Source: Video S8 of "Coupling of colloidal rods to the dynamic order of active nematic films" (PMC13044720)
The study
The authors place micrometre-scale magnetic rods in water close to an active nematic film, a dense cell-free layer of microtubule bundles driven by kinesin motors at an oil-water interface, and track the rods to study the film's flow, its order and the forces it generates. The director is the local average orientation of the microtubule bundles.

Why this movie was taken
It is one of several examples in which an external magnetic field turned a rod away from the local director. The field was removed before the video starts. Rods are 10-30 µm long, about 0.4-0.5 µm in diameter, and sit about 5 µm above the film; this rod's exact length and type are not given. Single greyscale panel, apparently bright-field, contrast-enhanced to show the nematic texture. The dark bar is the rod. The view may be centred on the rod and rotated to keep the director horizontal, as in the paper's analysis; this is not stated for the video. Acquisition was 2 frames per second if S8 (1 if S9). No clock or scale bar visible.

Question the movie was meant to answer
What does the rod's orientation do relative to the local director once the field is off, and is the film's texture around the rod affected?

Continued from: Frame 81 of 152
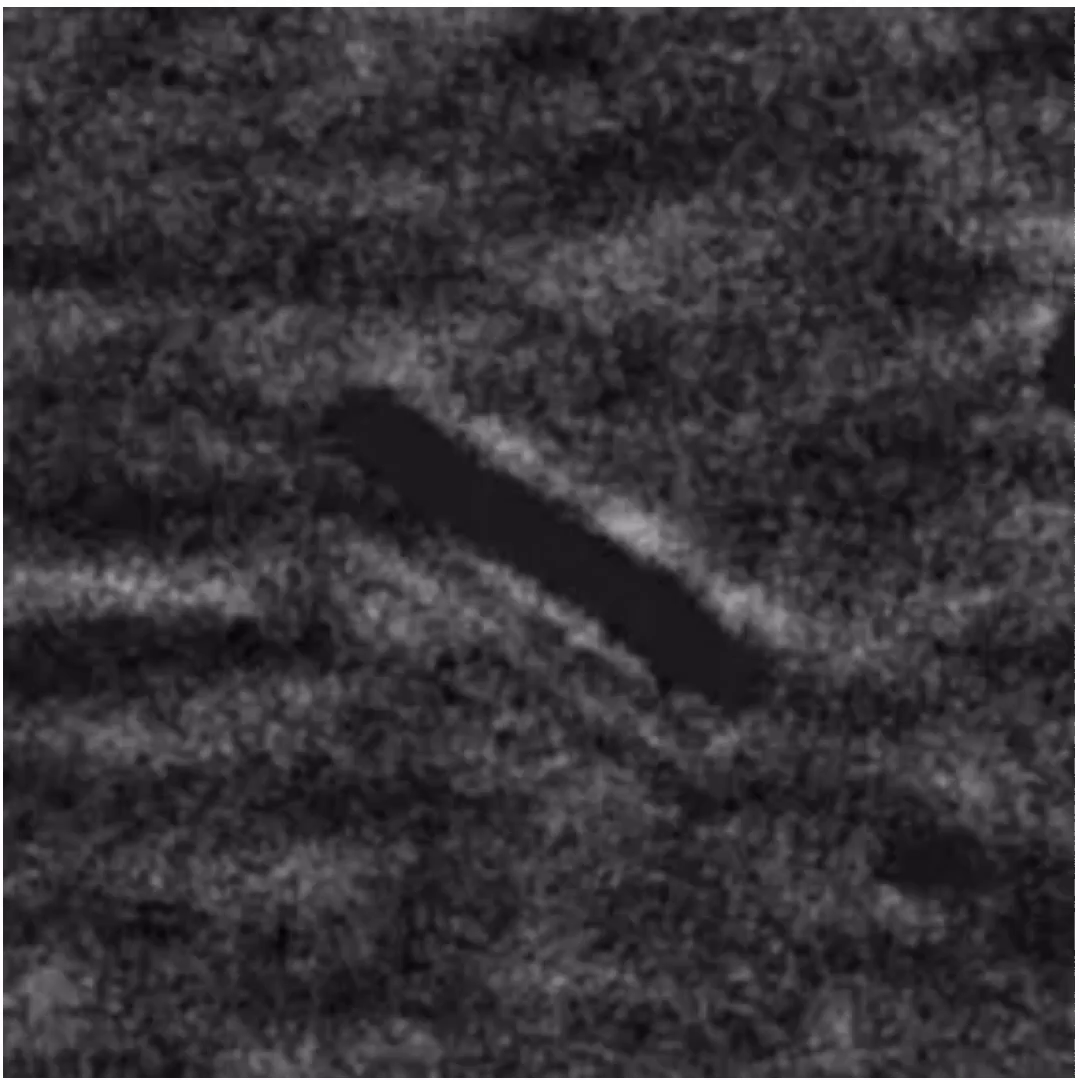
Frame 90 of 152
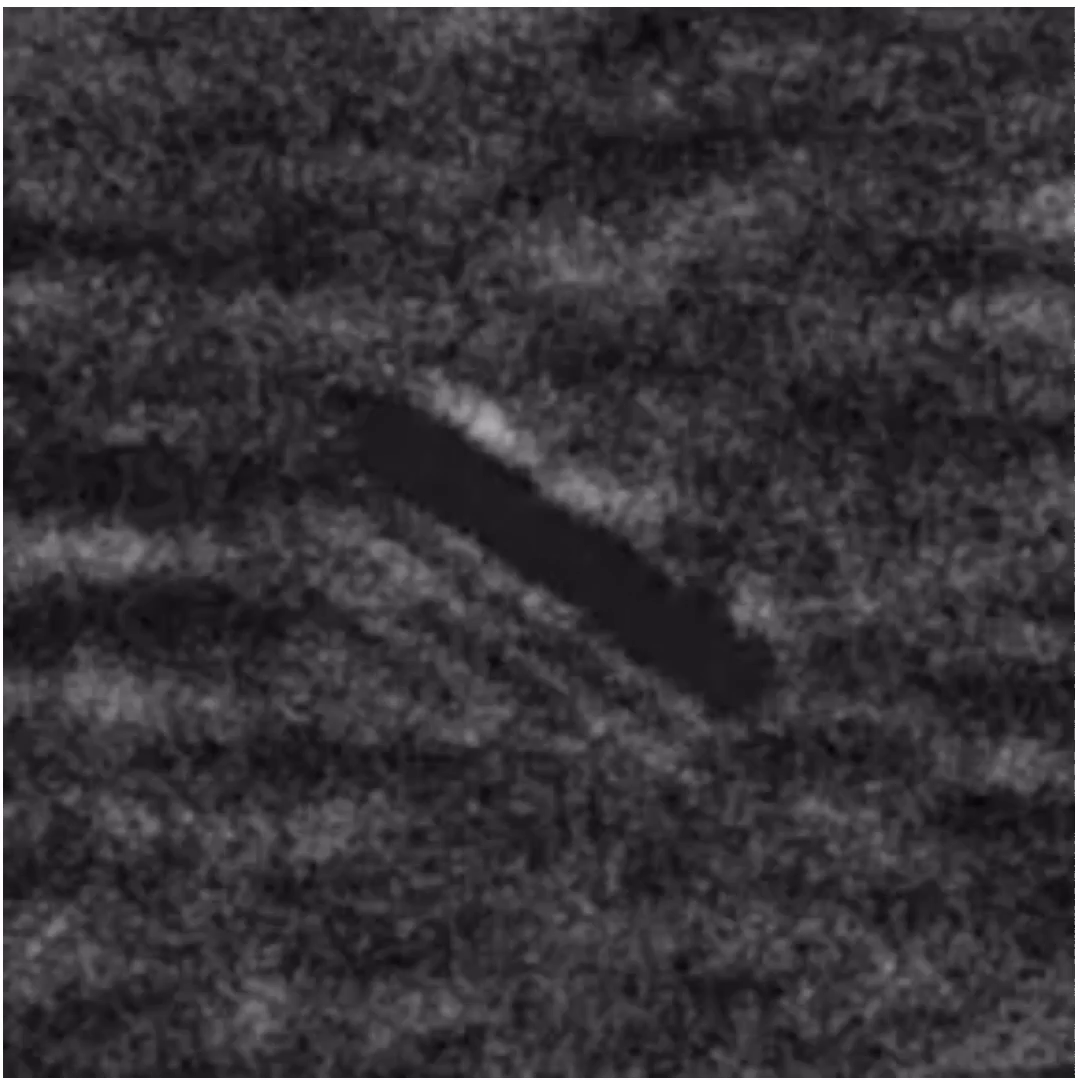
The rod makes no net progress toward the director because it turns back on the way: it first holds, then swings roughly 4-5 degrees away between two fresh images and stays there for the next. Over the last two images it recovers nearly all of this, ending within a degree or two of where it began.

Steady stretching along the bundles cannot turn it away, so something opposed that torque. Thermal kicks could: by rough calculation they turn the shortest rods a few degrees in half a second, but the longest only about one. A swirl of the surrounding film is unlikely, because the tracked striations rotate by less than about half a degree as the rod swings back, and that also argues against a rotated view. Their average slope does seem a few degrees steeper in the same sense for a few images, which is hard to tell from changing texture.

The second body has left the view. Striations on the far side of the rod move toward its level more than those on the near side move away, so the film goes on closing in across the director by about 3%. The flank lines broadly follow the rod back and forth, as fringes would, and the film shows no lasting reorientation.

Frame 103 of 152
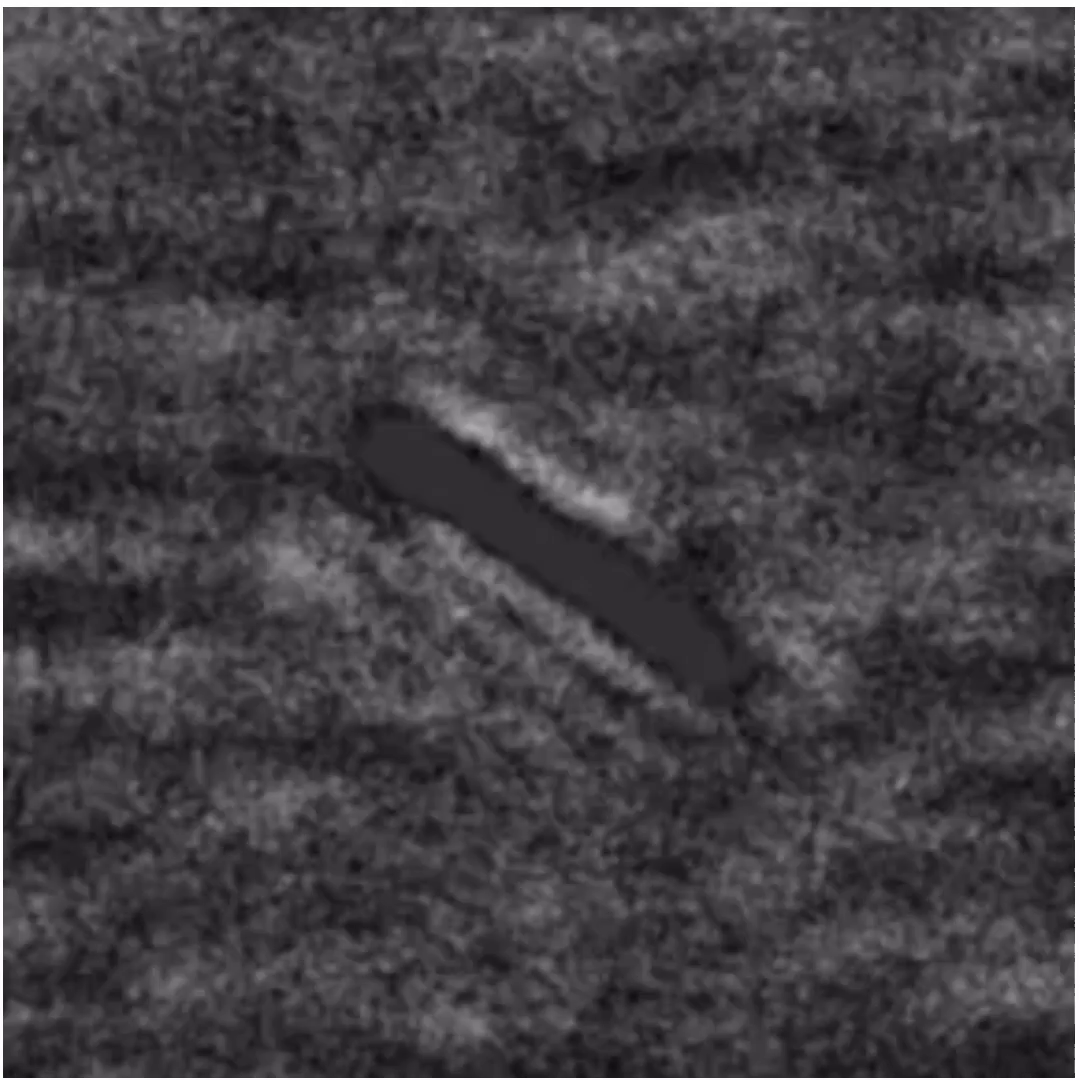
The rod has stalled partway to the director. Over nine fresh images it wavers by a degree or two, with no net gain beyond about that, and remains about 54-57 degrees round from its starting side, some 33-37 degrees from the bundles. This hold is longer than the earlier pauses, so thermal kicks alone are a less likely cause.

Yet the film gives one of the clearest signs of stretching. Striations on both sides shift toward the rod's level, by about 3-7% of its length, and a bright patch on the far side moves outward along the bundles by roughly 10%. Over the whole view the film closes in across the director by about 7% and extends along it by a similar amount, as expected if motors extend the bundles. Its pace is no slower than while the rod was turning quickly. By rough calculation this flow would turn a thin rod about 3 degrees, perhaps less 5 µm above, so the stall needs a small opposing torque, but it does not come from a lull in the film's extension.

The flank lines stay parallel to the rod. The broad striations may tilt away from it by a few degrees, mostly at one end of the view, so no lasting bundle reorientation near the rod is resolved.

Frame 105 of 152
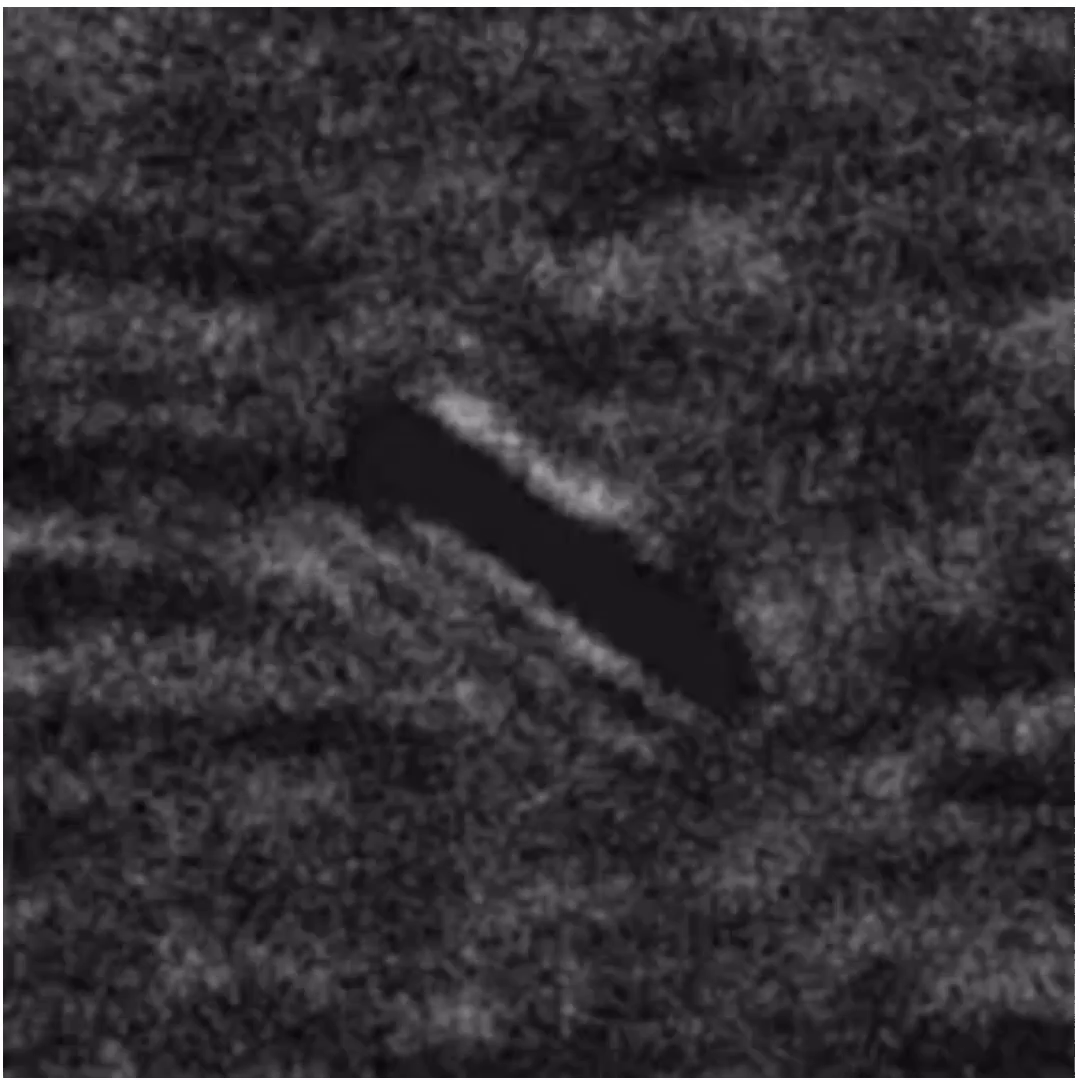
The rod stays stalled partway to the director. In the single fresh image here (the other is a repeat), its axis and flank lines differ by no more than a degree or two, leaving it about 35-37 degrees from the bundles. Its darker, thicker look comes with overall darkening, probably a contrast or focus change.

The film has not stopped. Its fine grain is new, and while the striations on one side of the rod keep their places, those on the other rise toward its level by about 1% of the rod's length. That closes the view across the director by just under 1%, which is about the usual pace for one update. By rough calculation it would turn a thin rod by only half a degree, so a rod that barely turns here is not evidence that motor-driven flow has weakened.

On the flank away from the earlier second body, a bright line bends from the rod's direction into the horizontal striations. Fringes overlapping film texture could produce this, so bundle bending remains unresolved, and the wider director is unchanged.

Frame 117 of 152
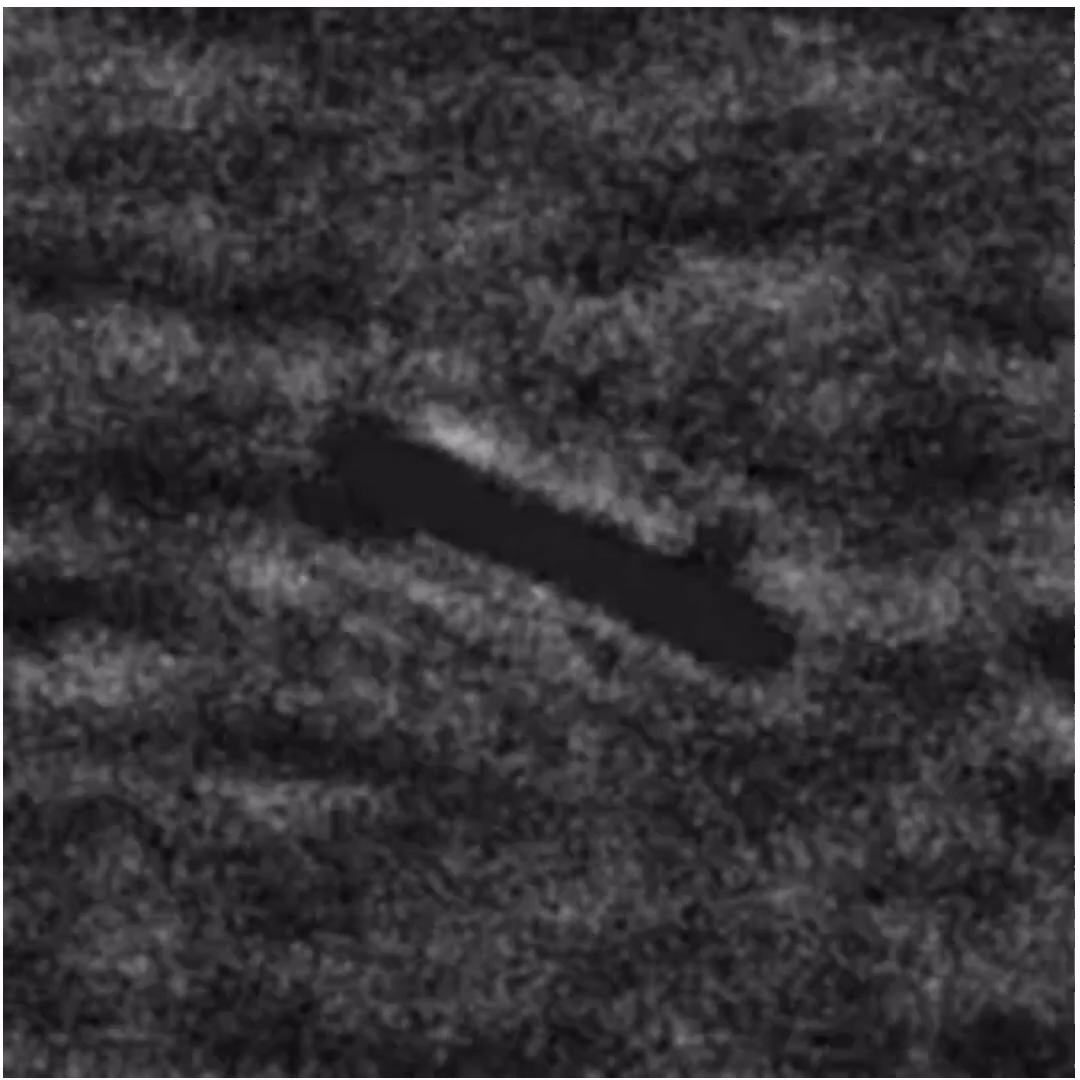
The stall ends and the rod turns toward the director again, gaining about 11 degrees in small steps, almost all in one direction, over seven fresh images (frame 113 repeats 111). It now lies about 23-24 degrees from the bundles. The long hold was therefore no stable resting angle.

The film does not change pace to explain the release. On one side of the rod, striations move toward its level by 8-9% of its length, while those on the other barely shift, so the film closes in across the director by about 7%, much as it did during the stall. By rough calculation that would turn a thin rod only about 2 degrees, and stretching alone would have to be three to four times stronger. The film's slight swirl runs against the rod's turn, so it cannot help. An elastic torque, or flow on the rod's own scale that this tracking cannot see, probably supplies the rest.

The flank lines flatten with the rod, as fringes would. A dark notch near one end also stays with the rod, so it is probably optical or attached material. The broad striations keep their direction, with no lasting bundle reorientation.

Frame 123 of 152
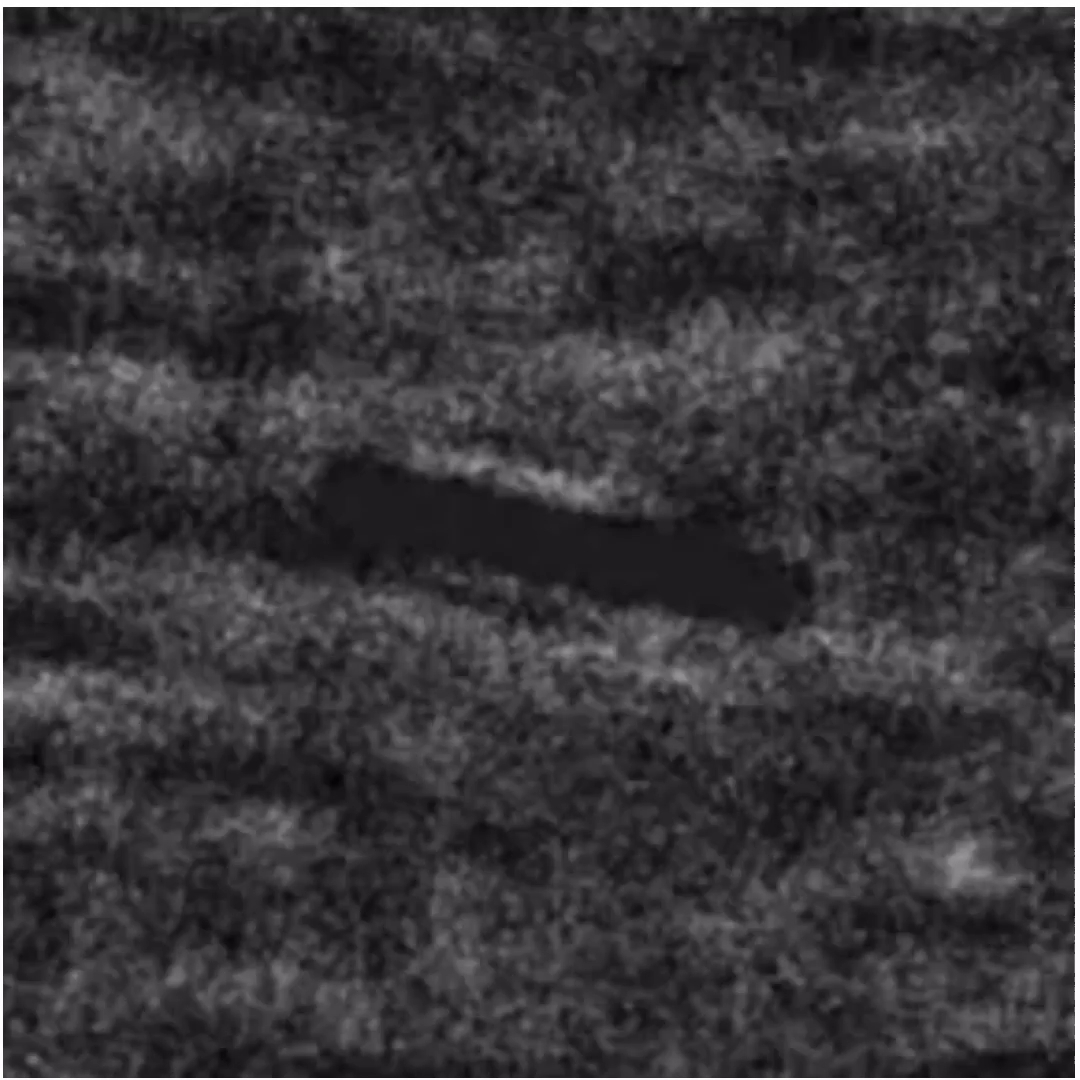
The rod turns another 12-13 degrees toward the director, and this time the bundles also turn toward it: in the last two images their average slope swings by about 6 degrees, so only about 5 degrees now separate the two. The rod's turn is uneven: it gains a degree in each of the first two fresh images, then about 4 and another 6-7 in the last two.

A steady stretching flow should turn the rod more weakly as it nears the bundles, so the late speed-up needs another torque. Striations on both sides shift the same way across the director, by about 7-8% of the rod's length on one side and 5-7% on the other. Most of that is relative drift; the remaining inflow would turn the rod by less than a degree. The film's tracked swirl is about 1-2 degrees and runs opposite to the rod's turning, in the sense that brings the bundles to it. Elastic coupling or thermal kicks are therefore better candidates than swirl for the rest.

The dark notch fades as the rod turns, so attached material looks unlikely. Flank lines flatten with the rod. The bundles' swing appears well away from the rod as well as near it, so it may be the film's own motion and not a response to the rod.

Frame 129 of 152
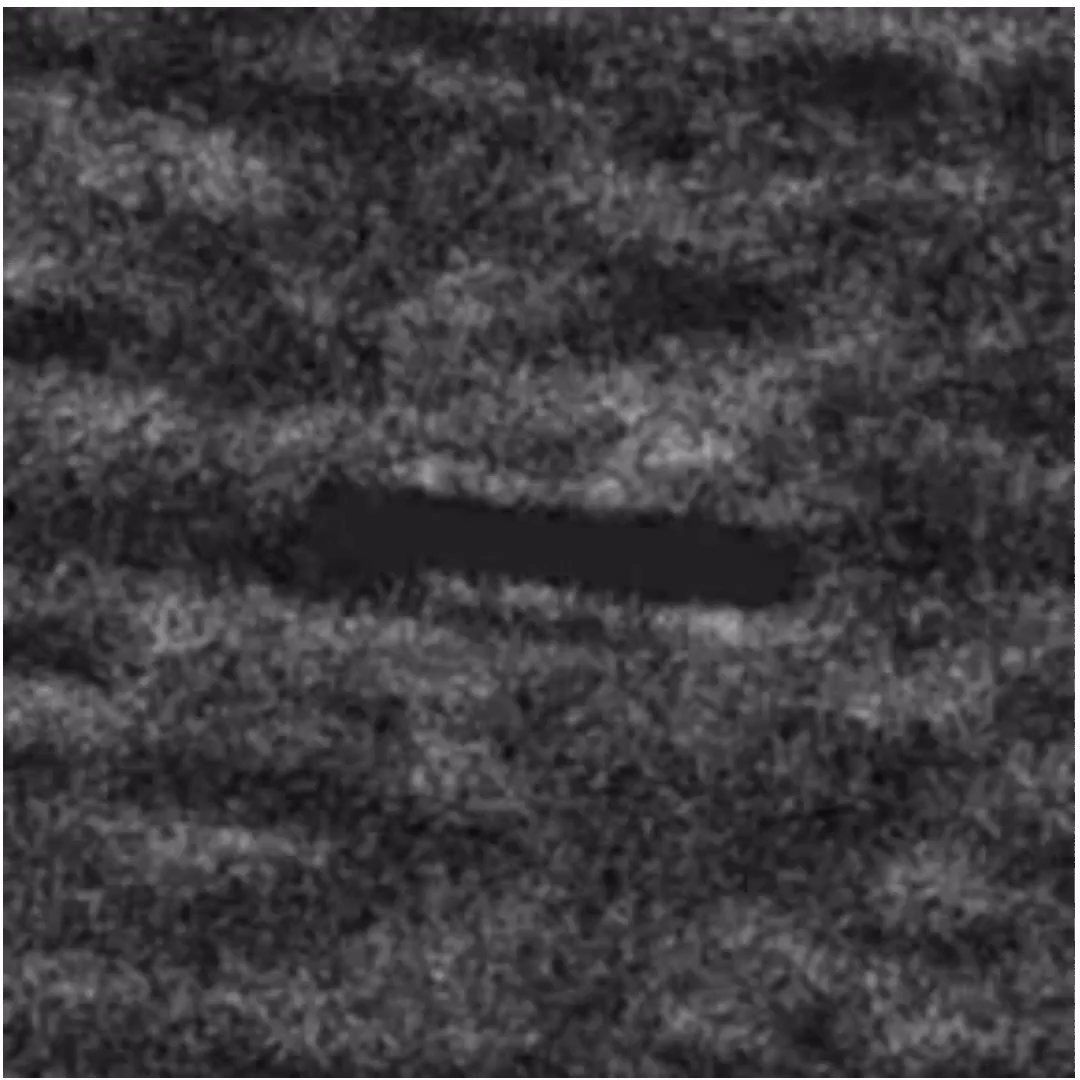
The rod now settles onto the director, gaining about 6 degrees over four fresh images (frames 125 and 127 are repeats). The bundles keep the slope of about 6 degrees that they have just taken up toward the rod, so the two agree within a few degrees, the limit of what the texture allows. Most of the rod's gain comes in the first and last of these images, with little net turning between. This slowing fits stretching flow, whose torque fades as a rod nears the bundles, but an elastic torque would fade too, so the approach does not separate them.

Striations on both sides shift the same way across the director, by about 6% of the rod's length on one side and 1-3% on the other. The excess is inflow of about 3% across the view, so the film is still extending, but a rod this close to the director should hardly turn in it. The film's slight swirl again runs against the rod's turn. Elastic torque or thermal kicks probably supply the rest.

Striations on one side briefly slope away from the rod, then flatten; no lasting wrapping around it is visible.

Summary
Kinesin motors slide microtubules of opposite polarity apart, extending bundles along their axis (PMC10165807) and dragging the water above. The film does this visibly throughout: distant striations spread along the director and close in across it, each by a strain of about 0.5 in all, at a fairly even pace. The passive rod starts 70-75 degrees from the director, already leaning off true crosswise. The opening image is held through frame 25 and the last from frame 129; between them fresh images arrive regularly, about two in every three frames. If each is one acquisition at 2 frames per second, the turn lasts about 35 seconds.

The rod is clearly turning by frame 34, slips back briefly around frames 43-46, and passes halfway near frame 61. It then slows, and from frames 76 to 105 stays about 33-37 degrees from the bundles, with a 4-5 degree backward swing before frame 90. Turning resumes by frame 117 and brings it onto the director, within a few degrees, by frames 123-129. The striations stay broadly level, but their average slope flattens by about 10 degrees by frame 62 and swings back by about 6 degrees, toward the rod, at frames 121-123.

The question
The movie answers the first part clearly: with the field off, the rod returns to the local director, turning in one overall sense from steeply crosswise (frame 1) through halfway (frame 61) and a long stall (frame 103) to alignment (frame 129). It does not show which torque does this. Stretching flow is present, but by rough calculation the broad film motion would turn a thin rod only about 24 of the 81 degrees it turns. Elastic coupling, flow on the rod's own scale or residual magnetism could supply the rest.

The second part is answered only partly. The director near and far drifts by up to about 10 degrees, but this is seen well away from the rod and may be the film's own motion. Close to the flanks, fringes that turn with the rod would hide weak or brief bundle bending, as at frame 62.

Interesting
1. The rod turns in bursts, with a long stall and a reversal (frames 76-105), while the film goes on stretching at much the same pace. I am confident of the mismatch, less of its cause: the stall is not a lull in motor-driven extension, so an extra torque on the rod comes and goes, or thermal kicks interfere. Tracking many rods and the film together, with rods over a motor-free layer measuring thermal noise, would test it.

2. The fast turns (frames 26-34, 56-62 and 105-129) far exceed what the measured film flow should produce; in the last, the film's slight swirl even runs the other way. An elastic torque or flow close to the rod may add to stretching. My confidence is moderate, because texture within a rod's width cannot be tracked. Sparse fluorescent microtubules beneath the rod would give local strain and vorticity; varying rod height, or stopping the motors while keeping the film aligned, would help separate elasticity from flow.

3. The bundles swing about 6 degrees toward the rod as it aligns (frames 121-123), and a striation curves steeply beside it at frame 62 and is gone by frame 71. Either could be a response to the rod, but film motion in the first case and a fringe in the second are at least as likely. Fluorescence imaging of the film alone, beneath a rod held crosswise by the field, would decide.

